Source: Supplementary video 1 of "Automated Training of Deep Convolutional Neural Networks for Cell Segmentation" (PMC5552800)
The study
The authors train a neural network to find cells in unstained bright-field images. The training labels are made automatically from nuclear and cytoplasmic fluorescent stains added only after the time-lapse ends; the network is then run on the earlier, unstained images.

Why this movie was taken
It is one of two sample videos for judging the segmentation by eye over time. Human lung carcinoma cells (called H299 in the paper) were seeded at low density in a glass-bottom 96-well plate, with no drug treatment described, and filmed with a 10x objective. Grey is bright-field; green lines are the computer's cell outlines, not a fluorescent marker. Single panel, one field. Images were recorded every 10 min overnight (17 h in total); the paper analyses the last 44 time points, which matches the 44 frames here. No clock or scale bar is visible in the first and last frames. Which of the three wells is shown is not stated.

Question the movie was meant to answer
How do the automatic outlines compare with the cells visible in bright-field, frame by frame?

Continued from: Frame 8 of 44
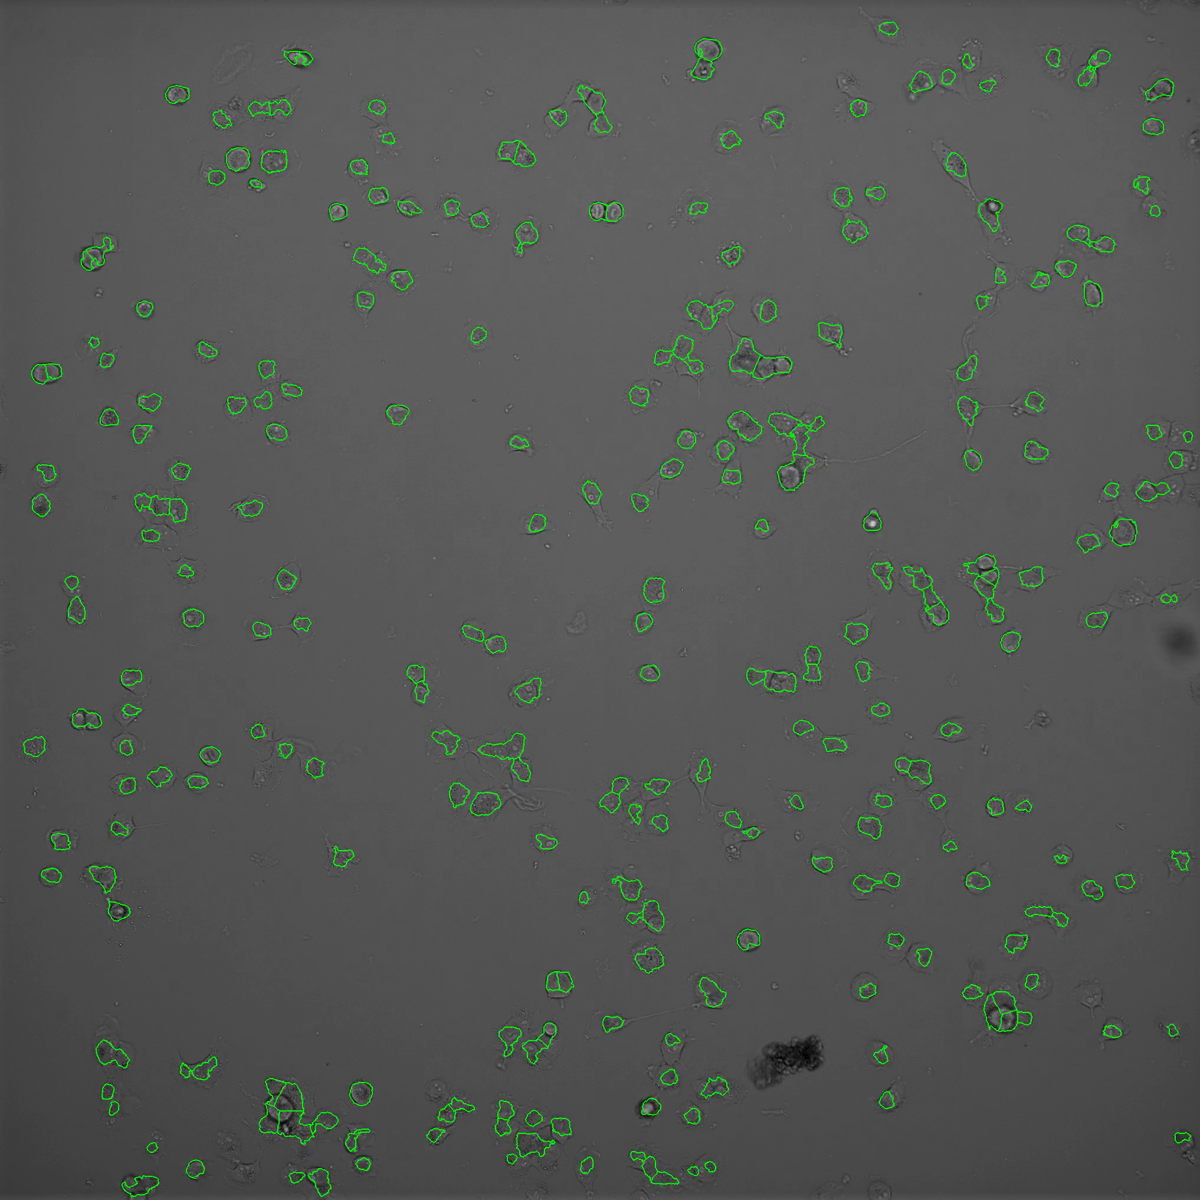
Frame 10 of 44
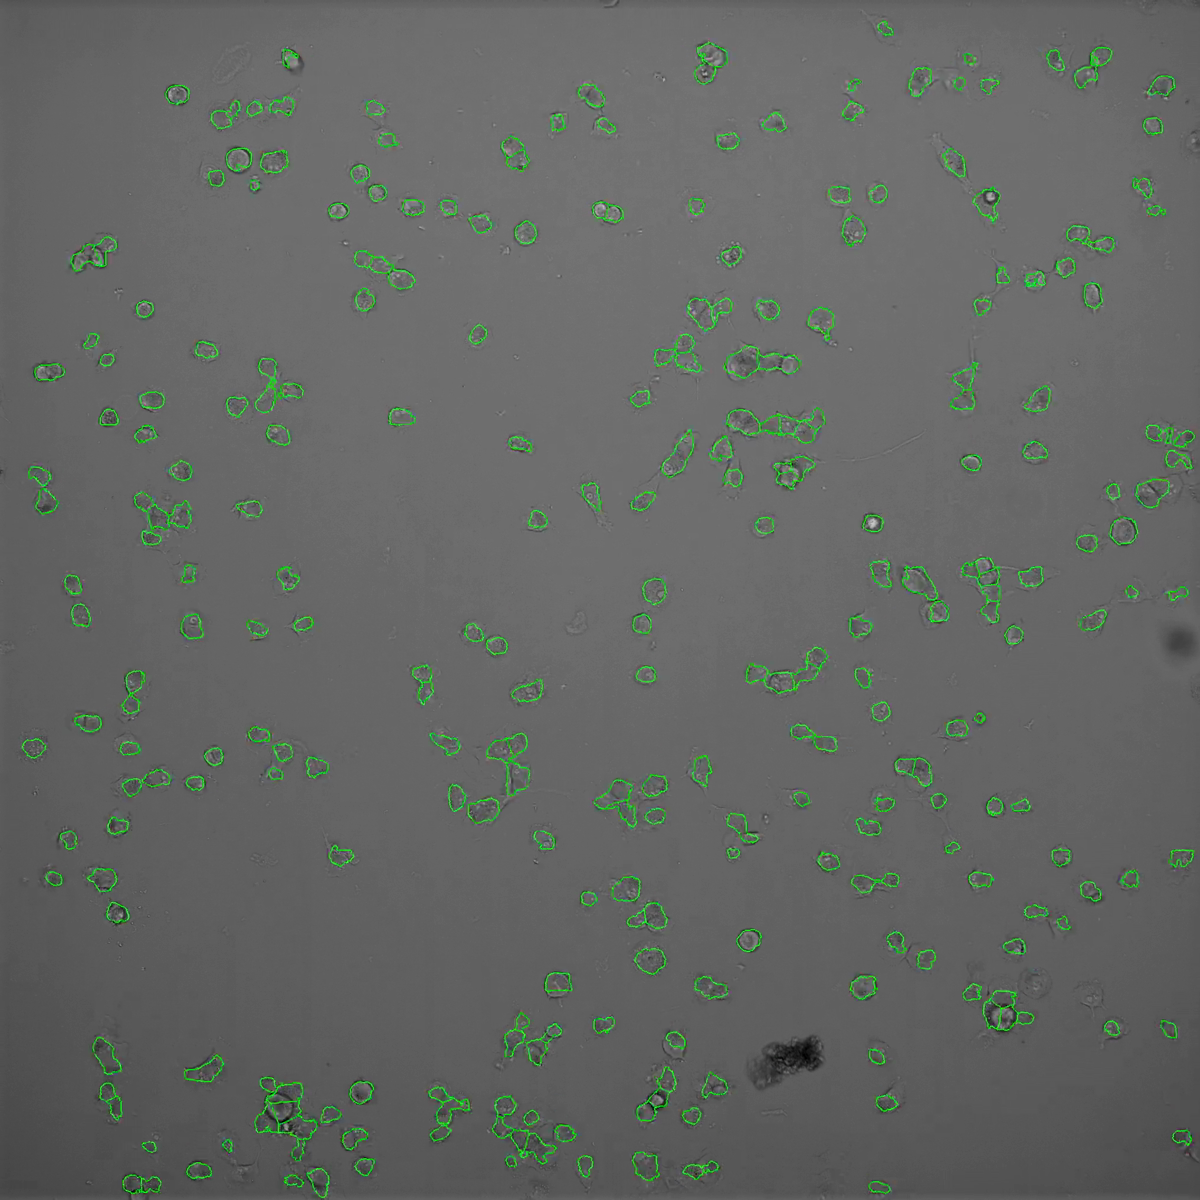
The cells that divided most recently are moving from the rounded mitotic state toward the flatter interphase one, at different rates. The pair near top centre is still compact and refractile after 20 minutes. The two far-left pairs look lower and less sharply rounded, as expected if cortical tension is falling and integrin adhesions are re-forming; a slight focus change adds to this. Each now shares a single outline, which cannot mean that the daughters have fused. The upper pair shows two bodies with a dark notch between them, so its division is now well supported. In the small cluster above it, another refractile disc has become two round bodies, a further division.

The broader cell left of the debris loses its midline outline and stays one body, but it is rounding and carries a faint internal bar, possibly a metaphase plate.

The tailed cell's process still reaches the same distant point, so its far end remains attached. The large neighbour it touches rounded up ten minutes into the last half hour and now looks ragged and brightly blebbed; difficult mitosis or early death could do this. Left of the tailed cell, two bodies share one long outline, a merging error.

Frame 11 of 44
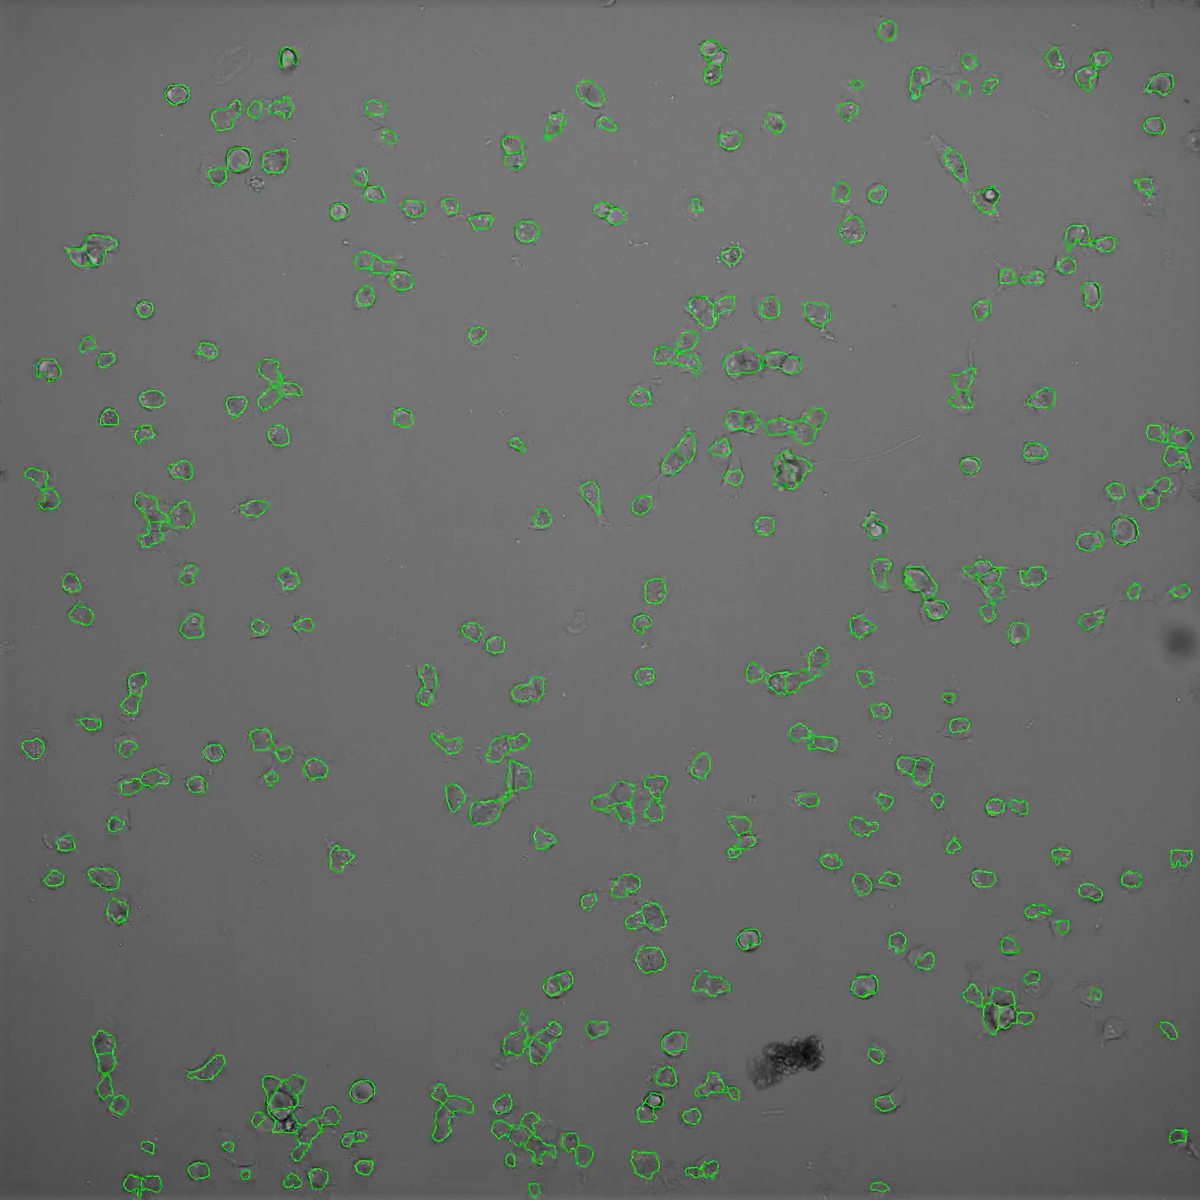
Cells on both sides of the debris are in the rounded state expected of mitosis. The cell just above and right of it, whose body had already drawn in its skirt, is now a compact disc with a dark, sharp edge, and an attached cell just left of the debris swells into a large smooth disc within about ten minutes. Such rounding fits mitotic entry, when adhesions loosen and cortical actomyosin tension rises, but no chromosome plate is clear in either, and detachment or stress remains possible. Farther left and above the debris, the broader cell that carried a faint internal bar is now oblong, with two halves meeting at a midline. Early cytokinesis is likely, though separate daughters are not yet clear. The persistently round cell below centre gains only a notch in its outline, not a convincing furrow.

Left of the tailed cell, the long outline is again split between two bodies, supporting the earlier merging error. Thinly spread cells above and right of the debris are still difficult: two regain outlines around part of their central body, while a neighbour stays visible without one. Their flat lamellae probably give too little contrast. Elsewhere, most cells barely move.

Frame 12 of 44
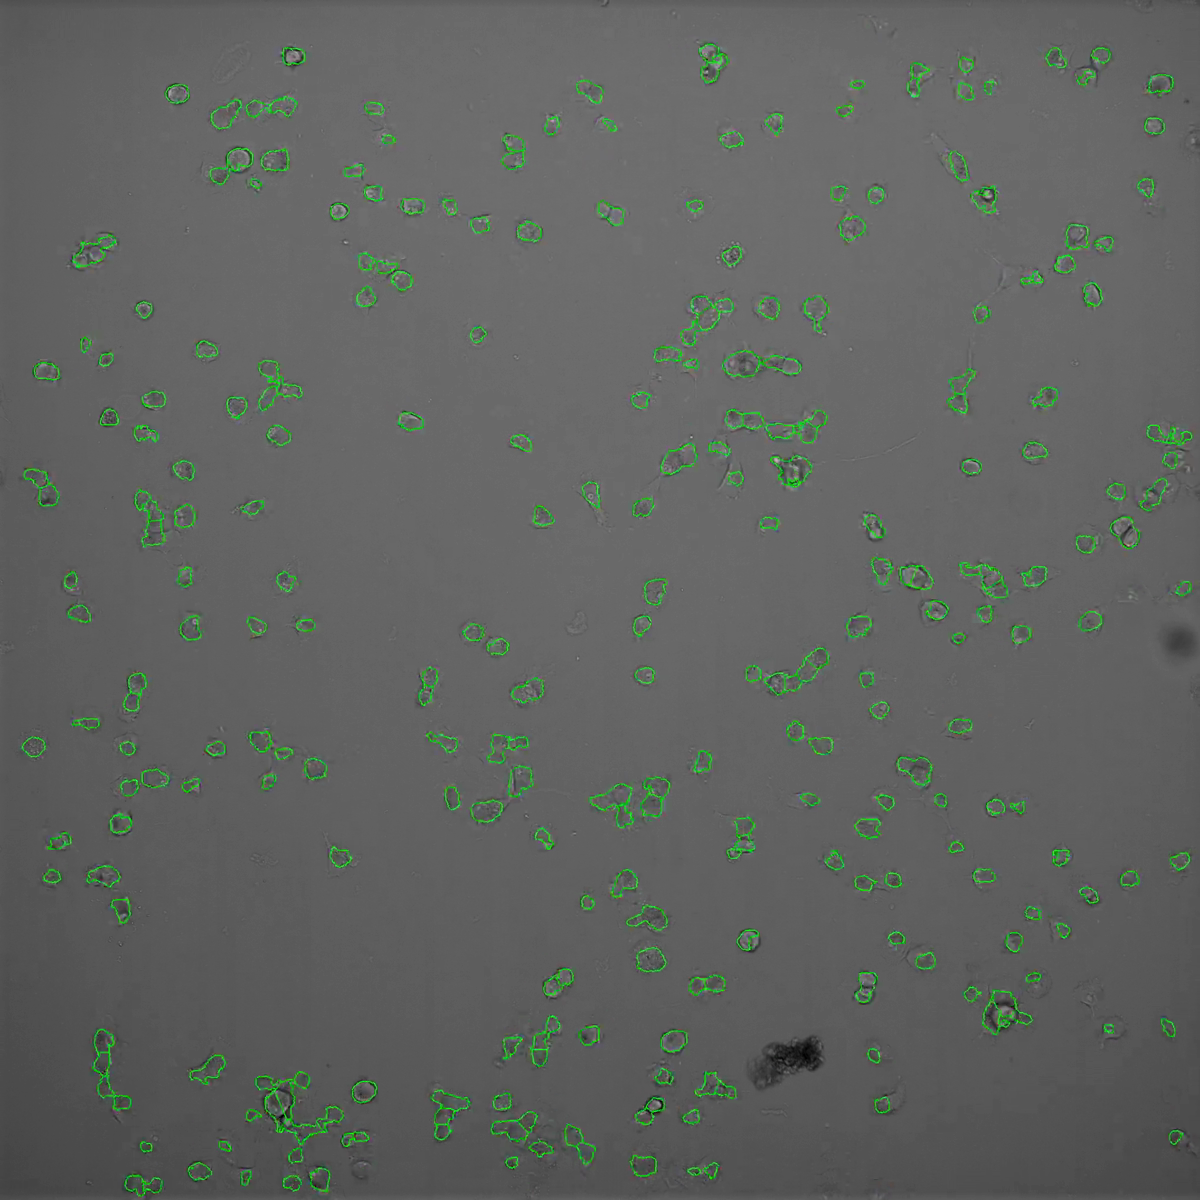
Three rounded cells are in or through cytokinesis in this ten-minute interval. Near the right edge, just above mid-height, a large smooth disc is replaced by two facing lobes with a dark, straight boundary between them. Above and right of the debris, the rounded cell is now two small refractile bodies, one above the other, which makes mitosis a much better explanation for its rounding than stress or detachment. Left of the debris, the oblong cell with the midline is now two clear round bodies. In all three, spindle elongation and an actomyosin ring probably produced the split; complete abscission cannot be resolved. The disc just left of the debris stays single.

Farther toward the upper right, another body is now compact, with a slanting line inside. A metaphase plate is possible but unproven.

Just below and left of the right-edge pair, a flat cell with thin processes loses its outline yet stays attached, a detection failure where the cell is thin. The tailed cell keeps its long process.

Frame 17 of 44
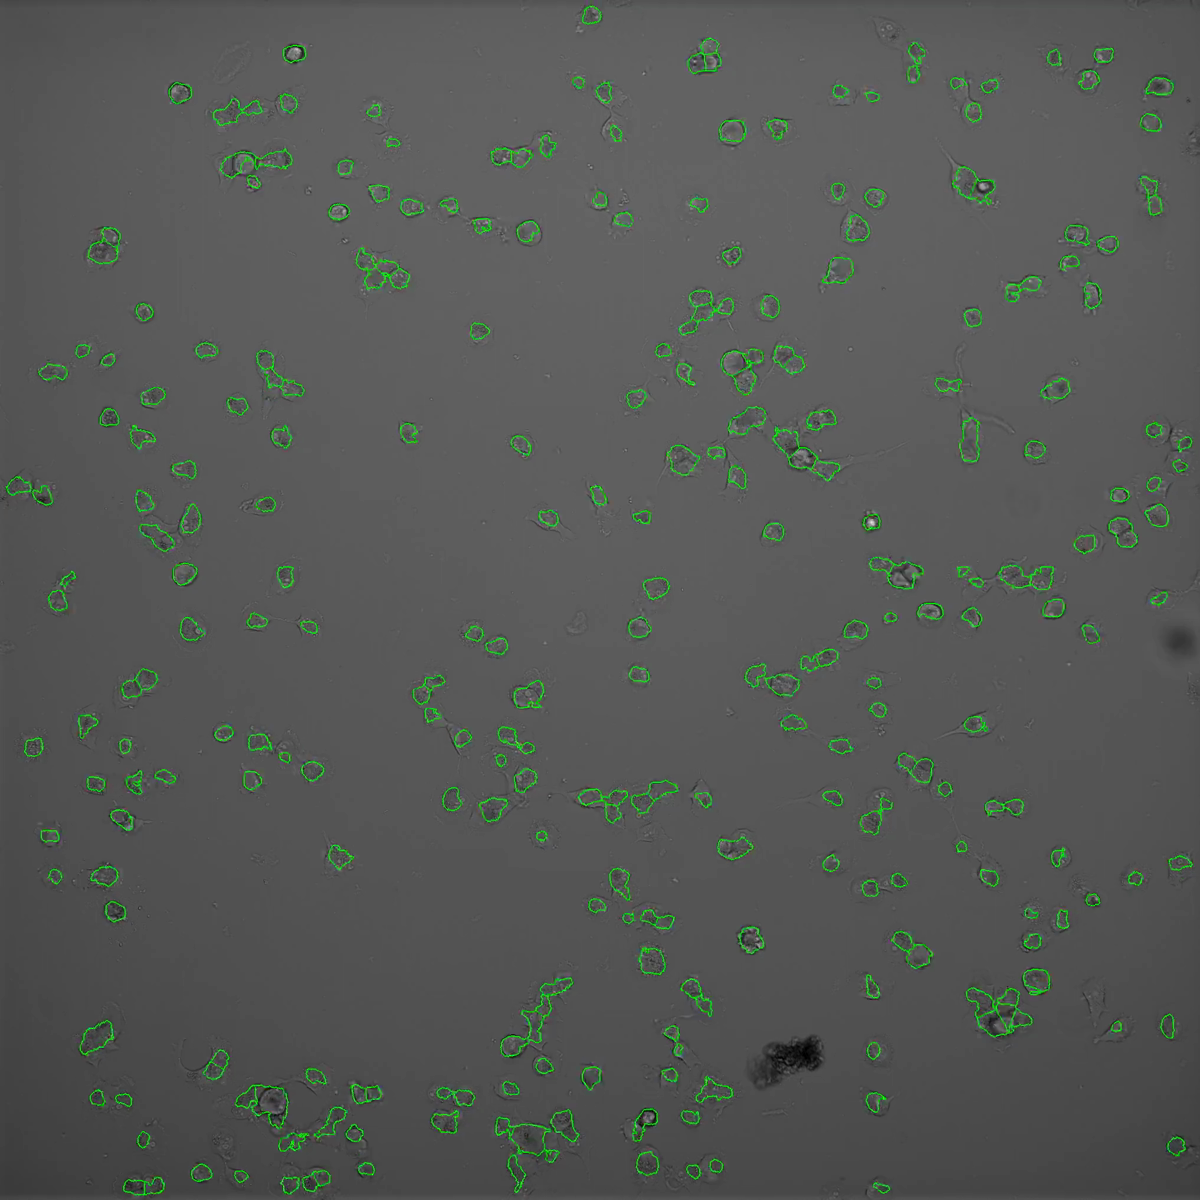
The persistently round cell above and left of the debris begins to bleb violently. It was smooth for more than two hours; its edge becomes bumpy about 20 minutes into this interval and is ringed by bright beads ten minutes later, and it is still blebbing at the end. Cortical contraction tearing membrane from cortex would do this, and early apoptosis is likely, though no fragments have left.

Division continues. The disc just left of the debris becomes two bodies and the daughters then stretch apart. The compact cell with the slanting line rounds fully and becomes two bright bodies by about 2 h 20 min, so late mitosis is likely. The daughters near the right edge stay in contact but lose their sharp dark boundary, consistent with respreading.

The tailed cell's far tip has not let go. Its body shifts back toward the tip while still touching its neighbour, which has become a compact bright body.

Above the blebbing cell, three neighbours crowd into one clump, and one outline covers them. Right of centre, a small bright-centred cell alternates between elongated and round, as it has from the start, so its smaller size here is not evidence of death.

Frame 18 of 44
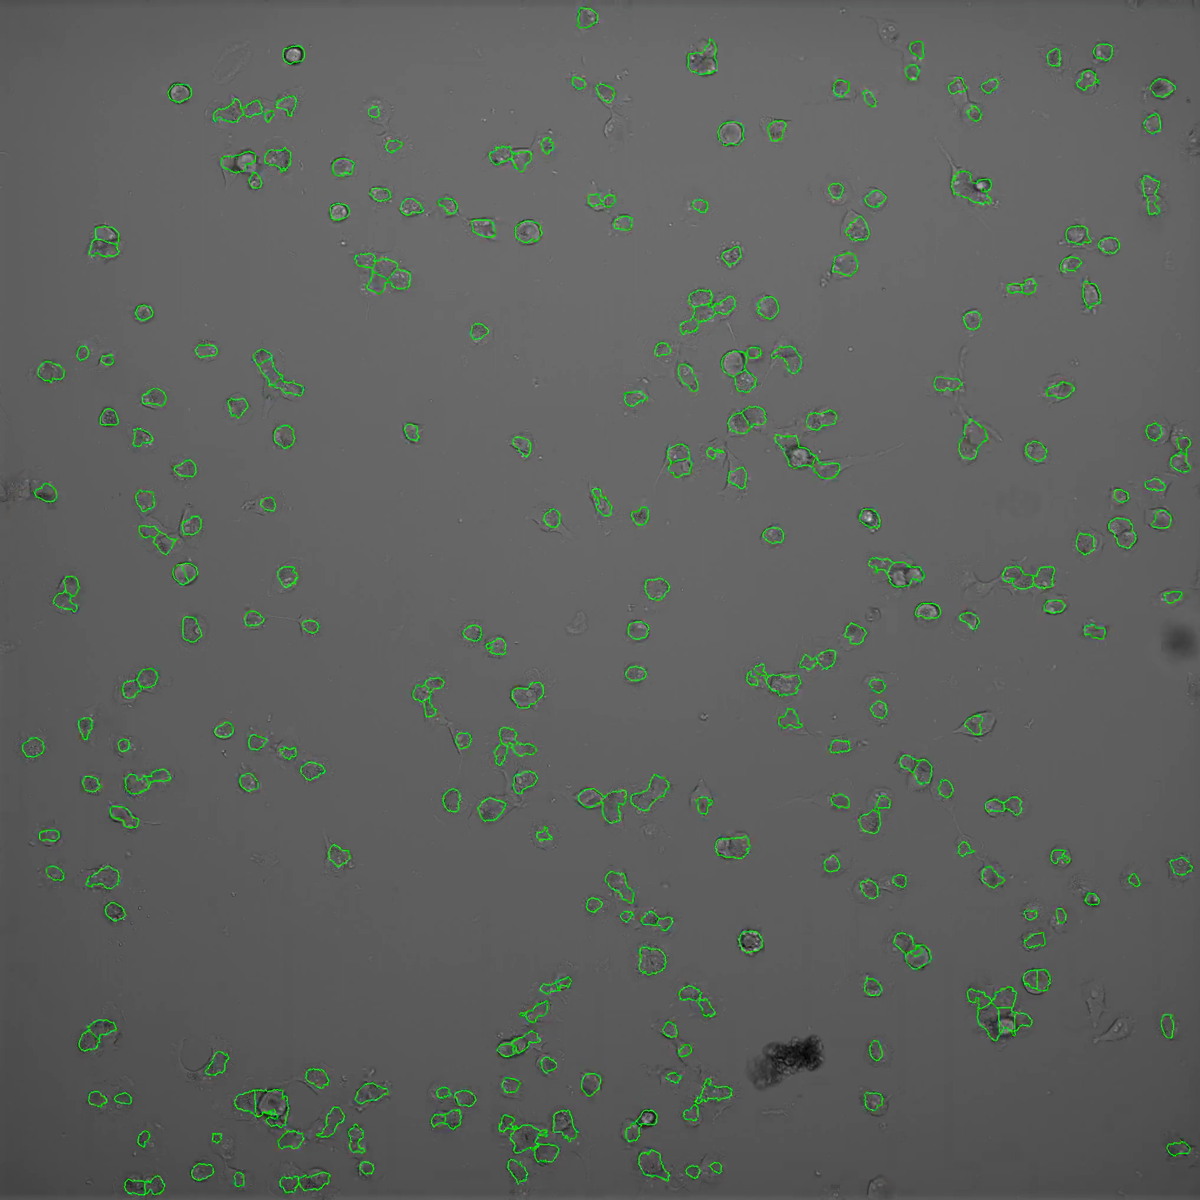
A tapered cell between mid-height and the lower right clump is pulling itself in. Its pointed tail shortens sharply in ten minutes while the body stays in place and thickens toward its broad end. In crawling cells this happens when a rear adhesion lets go and myosin draws the tail in; early rounding before mitosis would also begin this way. It is not the tailed cell followed since the start, whose long process still reaches its distant tip.

The persistently round cell above and left of the debris is still ringed by bright blebs; its overall outline is a little smoother, with no furrow. Staying round for nearly three hours is long for normal mitosis, so arrest, death or poor attachment is more likely. Right of centre, the small bright-centred cell is broader again. It has swung between these sizes repeatedly, so this looks like continuing shape change rather than recovery or decline.

Two rounded cells, one far left near mid-height and one above the lower right clump, gain dividing outlines. Late mitosis is possible, but separate daughters are not clear. Several flat cells lose outlines while remaining attached, so these are detection gaps rather than cell loss.

